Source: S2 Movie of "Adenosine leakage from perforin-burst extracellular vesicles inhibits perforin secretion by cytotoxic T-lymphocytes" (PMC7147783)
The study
The authors isolate EVs by ultracentrifugation from the culture medium of human breast cancer cells (MDA-MB-231-luc-D3H2LN). They ask how EVs respond to perforin, the pore-forming protein released by cytotoxic T-lymphocytes, and analyse the metabolites that EVs contain.

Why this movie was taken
It is the perforin-treated recording of EVs from vehicle-treated cells (0.1% BSA, no IFN-γ). Other movies show EVs given only CaCl2, or EVs from IFN-γ-treated cells. EVs (18 ng in PBS) were left on mica for 10 min, washed and imaged in PBS at 21°C by high-speed atomic force microscopy (AC mode, BL-AC10DS-A2 cantilever). CaCl2 and then perforin (1 µL of 20 ng/µL into about 150 µL) were injected into the liquid cell. There is no fluorescent marker; brightness presumably reports surface height (brighter is higher), though no scale is given for this movie. Single panel, 500 × 500 nm, 200 × 200 pixels (2.5 nm per pixel). The movie starts 440 s after perforin was added; 1 frame per second, 192 frames, played at 10 frames per second.

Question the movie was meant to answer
Do the shape, height or outline of EVs change in the presence of perforin, and if so, how and when?

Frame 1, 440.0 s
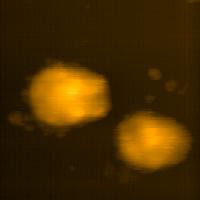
The system is two extracellular vesicles shed by breast cancer cells: each is probably a lipid bilayer studded with the parent cell's membrane proteins, enclosing water, metabolites and other cytosolic cargo. Adsorption to mica holds them still and probably flattens them, so each outline reflects membrane tension, internal contents and adhesion. Perforin is known from other work to bind lipid membranes through its calcium-dependent C2 domain, then assemble into rings or arcs that open pores up to roughly 15–20 nm wide. Cytotoxic T cells use these pores to let granzymes into target cells. A vesicle has no cell's repair machinery to call on, so the question is whether perforin makes it leak, deflate, deform or resist.

At 440 s after perforin addition, both vesicles are still raised, with no open hole or collapse resolved. They measure roughly 150–200 nm across, including some broadening by the tip. The one on the right is a smooth dome; its neighbour is lumpier, with an angular side and a shallow dip between higher ridges, perhaps from uneven cargo, a fused or attached smaller vesicle, or earlier perforin damage. Low particles about 30 nm wide lie nearby and could be small vesicles, protein aggregates or perforin assemblies. Without an earlier frame, no feature can yet be credited to perforin.

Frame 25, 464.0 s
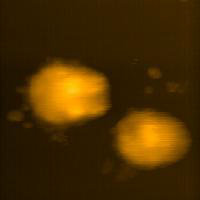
Both vesicles keep their shape through these 24 s, so perforin, if it has bound, is not causing rapid collapse at this stage. Their outlines and high points vary no more than they do from one scan to the next. The lumpier vesicle keeps its two ridges, the dip between them and its blunt side, so these are stable features of its membrane or contents rather than a passing dent. An intact outline does not rule out pores: ions and small metabolites could leak through them while membrane, adhesion and larger cargo hold the shape.

The movement is in the small material on the mica. Low particles that lay against the lower rim of the lumpier vesicle give way to a loose cluster a few tens of nanometres away, and a small particle above the smoother vesicle shifts about 20 nm while its larger neighbour stays put. Weakly held protein, including perforin, or membrane fragments could move this way, perhaps nudged by the tip. Shedding from the vesicle is possible but not shown.

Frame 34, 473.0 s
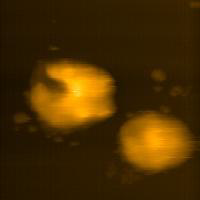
The lumpier vesicle now fails locally, losing part of its upper-left side within about 3 s. Its rim is whole at 470 s, a small notch appears at 472 s, and one second later this is a cleft roughly 100 nm long and 40 nm wide running inward to the central high point. A low shelf remains at the outer end, probably collapsed membrane still stuck to the mica.

The cleft is much wider than one perforin pore. Perforin arcs or clustered pores may have weakened the bilayer until tension and adhesion tore it open from the edge, but no pores are resolved, and tapping by the tip could have started or widened the tear. The rest of the vesicle stays high, where a simple water-filled sac should slump once opened, so dense cargo, internal compartments or stiff membrane probably hold it up. The smoother vesicle, in the same solution and under the same tip, stays intact, so susceptibility differs between vesicles.

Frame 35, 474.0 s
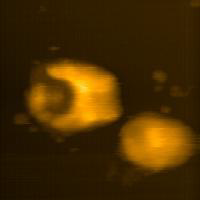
The opening in the lumpier vesicle spreads within one second, as part of the body still standing at 473 s sinks and the whole vesicle begins to spread over the mica. The narrow cleft becomes a rounded basin about 70 nm wide and 90 nm long, bounded by a smooth curved edge. Its floor, including a faint mound, lies above the mica, so lower membrane or cargo probably remains stuck there. A lower arc of the old outer wall persists on the far side, so the roof has opened more than the whole margin.

The surviving high body shifts roughly 12 nm toward the neighbouring vesicle, beyond the drift they share, and the total area the vesicle covers is now about a fifth larger than before the tear. Membrane released from the dome is probably being laid down on the mica, as when an opened vesicle flattens into a supported patch, while recoil, displaced contents or a push from the tip carries the body sideways. The smooth edge fits a fluid bilayer retracting from a tear, perhaps begun at perforin-weakened membrane, though loss of a separate compartment would look similar. The internal support I proposed earlier must be uneven, holding up only part of the vesicle. The smoother vesicle remains intact.

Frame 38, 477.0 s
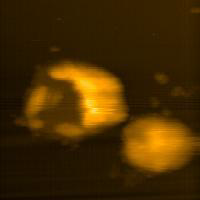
The lumpier vesicle continues to open and to flatten outward onto the mica. The edge of its high body retreats about 15 nm on average beyond the drift shared by the neighbouring vesicle, widening the basin to roughly 90 by 110 nm. The retreat is uneven: about 10 nm along the upper part, where the outer side of the body moves outward by a similar amount, and up to 40 nm at the lower end, where the arm joined to the body at 474 s sinks. So the upper part of the body is mostly being displaced, while the lower arm truly collapses. The covered area grows by a further 13% or so, and the far wall breaks into separate low pieces.

The newly exposed floor is fairly even and stands above the mica at roughly a seventh of the original dome height. A single adherent bilayer left behind as the roof opens would look like this. A free bilayer edge normally retracts far faster than about 5 nm per second, so attached cargo, membrane proteins or adhesion probably resist it, or repeated tapping advances it stepwise. Material may be piling up along the high edge, although tip overshoot could exaggerate that ridge. Individual perforin pores remain unresolved, and the smoother vesicle stays closed.

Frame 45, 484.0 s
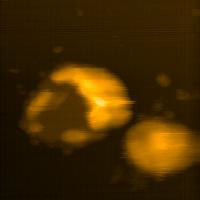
The torn vesicle finishes its rapid spreading and settles into an open but standing form. Its high edge retreats another 10 nm or so along the lower half by about 479 s, then moves only 1–3 nm in the next 5 s, so the burst ends abruptly rather than fading at a steady rate. The covered area levels off about 45% above its value before the tear, with base and wall pieces now lying some 25 nm outside the old margin on the far side and the high body about 30 nm outside it toward the neighbour. Released roof membrane has probably been laid down on the mica until adhesion, membrane proteins or remaining cargo balanced the pull of the free edge.

The surviving body is still rearranging. Its scattered high points gather into one peak within the first second or so, then its straight lower end rounds into a lobe and the blunt outer side sinks into a lower shoulder. A retracting membrane that folds or partly reseals to shorten its exposed edge could do this, as could shifting contents; the streak beyond the peak is probably the tip losing contact, not a protrusion. On the exposed floor, the faint mound and the low wall pieces remain, so the adherent base persists. The smoother vesicle stays closed, and perforin's role remains unproven.

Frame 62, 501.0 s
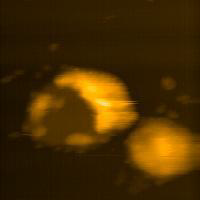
The torn vesicle has almost stopped opening and now behaves like a pinned, open shell. Once the drift shared with its neighbour is removed, its high edge retreats only about 7–10 nm in 17 s along the lower lobe, well under 1 nm per second, and not at all higher up. The area it covers no longer grows, so membrane is no longer spreading over the mica. The lobe narrows and its inner side straightens, while the outer shoulder becomes less distinct from it. Membrane is probably still relaxing locally, held by adhesion, proteins or cargo. This edge still shows no clear sign of resealing.

The exposed base persists: the low wall pieces and the faint mound beside the far wall remain. Small particles around the vesicle keep shifting or disappearing, as weakly bound protein or membrane fragments might.

The smoother vesicle stays closed more than 25 s after its neighbour tore. Continued scanning and perforin exposure have therefore not opened every vesicle, though neither can be singled out as the cause.

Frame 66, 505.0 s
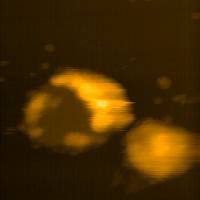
The torn vesicle remains pinned open, with no measurable advance or resealing of its edge over these 4 s. The high body, adherent wall pieces and nearby larger particles mostly shift together by about 10 nm, which is drift rather than membrane movement. The faint mound stays on the exposed base, so attachment to the mica still appears to hold the remnant in place.

The one modest change is in the lower lobe of the high body. From 503 s its outer side reads as a lower shoulder beside the ridge along the tear, so the blurring of that shoulder I noted at 501 s did not last. Membrane or cargo there may still be settling, though variable tip tracking on this steep side could contribute.

The smoother vesicle stays closed; its slightly changing outline is within scan-to-scan variation. Small particles between the vesicles continue to move or vanish, consistent with weak attachment, but their identity is unknown. Nothing here newly links the tear to perforin.

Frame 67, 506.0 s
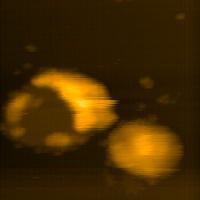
Neither vesicle visibly changes in this second; the torn one stays pinned open and its neighbour stays closed. The torn vesicle's high body, the low wall pieces on its exposed base, the smoother vesicle and the larger particles all move about 45 nm in the same direction with their spacing preserved. This is the imaged area moving over the mica, not vesicles sliding or membrane retracting.

With that shift removed, the tear edge neither advances nor reseals, and the faint mound and wall pieces stay in place, so adhesion and perhaps remaining proteins or cargo still appear to balance the pull of the free membrane edge. The outer shoulder of the lower lobe persists, while the jagged projection beside the peak is probably poor tip tracking.

The shift brings the smoother vesicle's far side fully into view, and no opening is resolved there either. Pores too small to see could still be leaking, so its response to perforin remains open.

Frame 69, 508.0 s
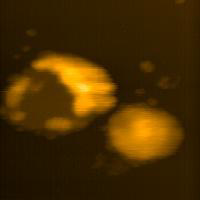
Neither vesicle changes measurably over these 2 s: the torn one stays pinned open and its neighbour stays closed. Both vesicles, the adherent wall pieces and the larger particles shift together by about 40 nm between 507 and 508 s, so this is again the imaged area moving over the mica. Relative to the wall pieces, the tear edge neither retracts nor reseals, consistent with adhesion, proteins or cargo still holding it.

On the outer side of the high body, the jagged projection shortens into a blunt bulge above the lower shoulder. This supports poor tip tracking as the source of the projection, rather than a membrane extension.

The faint, low material beside the smoother vesicle keeps its place against that vesicle at 507 and 508 s, just as it lay before the jumps. Its displaced look at 506 s came from the imaged area moving partway through that scan, so this material, perhaps protein or membrane fragments, is held more firmly on the mica than the small loose particles.

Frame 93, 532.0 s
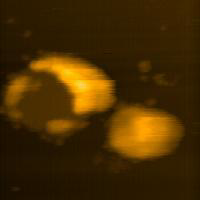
The torn vesicle has almost reached mechanical balance, but its remnants are still relaxing slowly. Over 24 s most of its high edge shows no clear further retreat or resealing. The thin arm at the end of the high body creeps about 5 nm inward over the basin, a small step near the limit of measurement. The low shelf that linked the lower lobe to the adherent wall piece below it thins, and by 524 s that piece sits roughly 5–8 nm farther from the lobe, a separation that then persists. Adhesion is therefore not perfectly rigid. The thin membrane or cargo between them was probably drawn into the thicker remnants or worn away by the tip, rather than cut by a resolved pore.

The smoother vesicle stays closed. Its sharply bounded high patch at 532 s appears in one scan only and could be tip tracking, so it is not yet evidence of deformation.

Among the loose particles, one moves about 30 nm between 516 and 520 s and stops beside a larger one, while nearby material spreads into a curved cluster. This fits weak adhesion and rebinding; the curve alone does not identify a perforin arc.

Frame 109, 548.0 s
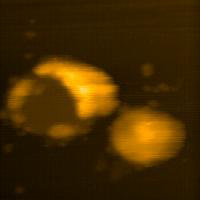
The torn vesicle is now close to mechanical rest. After removing roughly 10 nm of drift shared with its neighbour, its high edge moves no more than about 3 nm in 16 s, which is within measurement error, and it does not reseal. The gap between the lower lobe and the adherent wall piece no longer widens, so the slow separation noted at 532 s has stopped. Only the thinnest remnant still changes: the tapered end of that wall piece lies lower from 535 s onward, probably because unsupported membrane or cargo settled onto the mica or was worn by the tip.

The smoother vesicle stays a closed dome. Its sharply bounded high patch is gone by 535 s, supporting poor tip tracking rather than deformation.

Beyond the vesicles, the curved cluster keeps changing shape and is a low, loose row by 548 s while the larger particle beside it stays put. A stable perforin arc should hold its form, so loosely bound protein or membrane fragments fit better.

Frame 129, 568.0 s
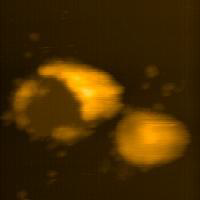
The torn vesicle stays in mechanical balance. Its high edge, adherent wall pieces and neighbouring vesicle shift together by roughly 12 nm, leaving no clear retreat or resealing over 20 s. The gap beneath the lower lobe and the faint mound on the exposed base also persist, so attachment to the mica, perhaps with remaining cargo, still holds the remnant open. The shoulder beside the lobe blurs again, but it has done so before and is probably variable tip tracking.

Loose material remains mobile: the row beyond the vesicles resolves into separate clumps, and a particle becomes distinct about 50 nm below the lower wall piece by 561 s. Rebinding from solution or fragments leaving the torn rim could explain that particle, but no release is seen.

The smoother vesicle remains a closed dome almost 95 s after its neighbour tore. Its survival supports a difference in susceptibility, without showing whether perforin or the tip caused the tear.

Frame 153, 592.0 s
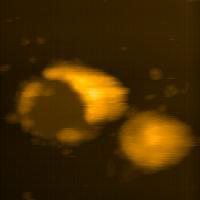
The torn vesicle remains in mechanical balance and its neighbour remains closed. The high body, adherent wall pieces, smoother vesicle and largest nearby particle shift together by roughly 12 nm, so that is drift. Once it is removed, the tear edge shows no measurable retreat or resealing over 24 s, and the faint mound and the gap below the lower lobe persist. Adhesion, perhaps with residual cargo, still appears to pin the remnant.

Only loose material turns over. Below the torn vesicle, what is probably a single particle hops about 40 nm between 572 and 576 s, then about 25 nm by 580 s. It stays there for some 4 s, steps back by about 30 nm by 586 s, hops again at 588 s, and is gone by 591 s. A new particle appears beside an older one above the vesicle by 592 s. Weak binding, or pushing by the tip, would explain these jumps, and the reversal of direction argues against steady drift; the particles' identity is unknown.

The smoother vesicle shows no lasting change in outline or height almost 2 min after the tear, so it has so far withstood whatever opened its neighbour, though leakage through unresolved pores remains possible.

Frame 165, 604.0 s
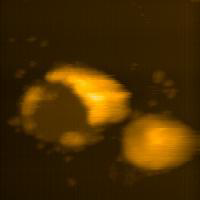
Both vesicles stay mechanically stable over these 12 s: the torn one neither retracts further nor reseals, and its neighbour stays closed. The high body, adherent wall pieces, smoother vesicle and largest nearby particle shift together by about 10–12 nm, so this is drift. The gap below the lower lobe and the faint mound also persist. Any slow relaxation is now too small to resolve, consistent with adhesion pinning the exposed base and remnant.

Loosely held material still rearranges. Beside the largest particle, a diffuse patch gives way to two distinct small particles, with the arrangement settled by 600 s. Below the torn vesicle, a particle present at 598 s lies about 20 nm away at 600 s, then stays near there. Protein or membrane fragments could be rebinding at favourable sites, but neither perforin assembly nor release from a vesicle is shown.

The sharp upper boundary of the smoother vesicle's high patch appears only at 604 s and is probably tip tracking, as at 532 s, rather than deformation.

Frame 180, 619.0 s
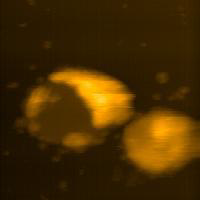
The smoother vesicle, closed and steady until now, suddenly deforms. Its dome still has one broad central high area at 618 s. By 619 s the former summit has dropped by about a quarter of its height, the high point lies about 30 nm nearer the upper rim, and the margin spreads roughly 15 nm outward there and slightly on the side facing its neighbour. The area it covers grows by about a tenth in this one second. The torn vesicle and largest particle keep their shapes and show only shared drift, so this change is local.

The vesicle had not been sinking beforehand: its height was steady for the three minutes recorded, so no slow deflation leads into this event. A lower centre with a wider base suggests that the dome is giving way and settling onto the mica, pushing contents to one side. Height summed over the vesicle does not fall, so a large loss of contents is not shown, although small solutes could leave unseen. Perforin pores could have weakened the membrane, but none is resolved, and tip pressure could dent a softened dome. With only one scan so far, lasting deformation is unproven.

The torn vesicle stays pinned, without retraction or resealing.

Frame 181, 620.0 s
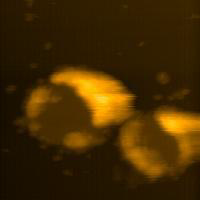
The second vesicle now ruptures: within one second of its dome denting, the roof opens into a basin roughly 70 nm wide and 130 nm long. A raised rim survives on the side facing its neighbour and along the bottom, while the high part beside the upper rim becomes taller and sharper-edged and runs out of the imaged area. The bilayer and its cargo have probably recoiled and piled up there as tension was released. The floor lies above the mica, at about the level of the neighbour's exposed base, so adherent lower membrane probably stays behind. The visible covered area is now about 20% larger than at 618 s, so, as in its neighbour, opening the dome also spreads membrane over the mica.

The dip at 619 s was therefore probably the start of this failure, which comes about 147 s after the neighbour's and follows a similar course. Gradual accumulation of perforin damage could explain that delay, but so could fatigue from tapping, and the basin is far larger than a perforin pore. The first torn vesicle stays pinned, so this rupture is local.

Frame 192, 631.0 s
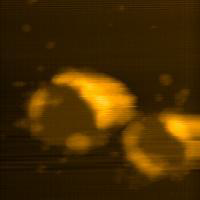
The second vesicle passes from its one-second burst into slow relaxation, much as its neighbour did after tearing. Over 11 s, with roughly 6 nm of shared drift removed, its basin widens only from about 70 to 80 nm. Most of this gain comes from the rim facing the neighbour, where a diffuse inner slope recedes by some 10 nm and becomes a narrower, sharper arc: the upper part by about 621 s, the middle mainly at 628 s. Loose roof membrane and cargo are probably being drawn into the rim or settling onto the base, though tapping could also flatten them. The visible covered area hardly grows further, so the spreading over the mica was largely complete within the burst.

The edge on the high side retreats only about 2–6 nm, so thicker material there probably resists the pull of the free bilayer. No resealing is seen, and the even floor persists, consistent with adherent lower membrane. The horizontal step in the high body from 629 s is probably tip tracking.

The first torn vesicle stays pinned. Similar failures suggest shared mechanics after opening, but do not show whether perforin started either.

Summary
Two breast cancer EVs, presumably membrane sacs around cargo, sat adsorbed to mica in perforin-containing buffer. Membrane tension, internal contents and adhesion together set their shapes. Both stayed raised and closed, without losing height, from 440 to about 470 s. The lumpier vesicle then notched at 472 s, and by 474 s its roof had opened into a broad basin. Its edge retreated at about 5 nm per second to 477 s, had nearly stopped by 479 s, and crept only locally afterwards. As it opened it spread over the mica, covering about 45% more area by 484 s. The smoother vesicle kept its height until 618 s, dented and widened at 619 s, ruptured at 620 s, and its basin widened slightly until 631 s. In both, membrane and cargo probably recoiled into a tall remnant, while a low, even base, probably adherent membrane, stayed on the mica. Neither visibly resealed. Perforin could have weakened both bilayers, but individual pores were not resolved.

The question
The movie answers this partly. In the presence of perforin, both EVs changed shape abruptly: a closed body became a raised remnant and partial rim around a low basin, and the outline expanded, by about 45% in the first and at least 20% in the second, which is cut off by the field edge. If the 50 nm full scale of the authors' 3D version applies, domes of roughly 23–26 nm fell locally to about 4 nm, near one bilayer, while part of each remnant rose. The 472–479 s frames show the first rupture, 619–631 s the second, and 618 s the second vesicle still closed. These changes came about 32 and 180 s into the recording, but the first 440 s of exposure are missing. In the authors' CaCl2-only movie, three EVs stayed closed for about 300 s; one lost roughly a third of its height and spread without opening. So flattening alone does not report perforin, whereas rupture was seen only with it. That control is shorter and scanned a larger area, with coarser sampling, so time and tip tapping are not excluded as causes.

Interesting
Neither EV sank before it opened. In the IFN-γ movie, one EV lost height over minutes after perforin, collapsed further, and only then opened, leaving a flat base and an arc. Leakage may precede rupture in some EVs but not others, or earlier deflation was missed here. Recording many EVs from before injection, with height profiles, labelled perforin and a dye-leakage assay, would test this.

The torn edges soon slowed and became almost fixed, far slower than a free fluid bilayer normally retracts. Membrane proteins, cargo or adhesion may resist retraction; I am moderately confident something does. Comparing protein-free liposomes, protease-treated EVs and less adhesive surfaces would separate these.

Both vesicles kept their tallest remnant on the same side. The tip may push membrane along a preferred direction, but opened EVs in the IFN-γ recordings keep crescents on different sides, so chance or cargo position is also plausible. Rotating the scan direction and varying force, with and without perforin, would test it.

The second vesicle failed about 147 s after the first. This could reflect different lipid composition, internal support or perforin load, or simply chance; the delay is certain, its cause is not.

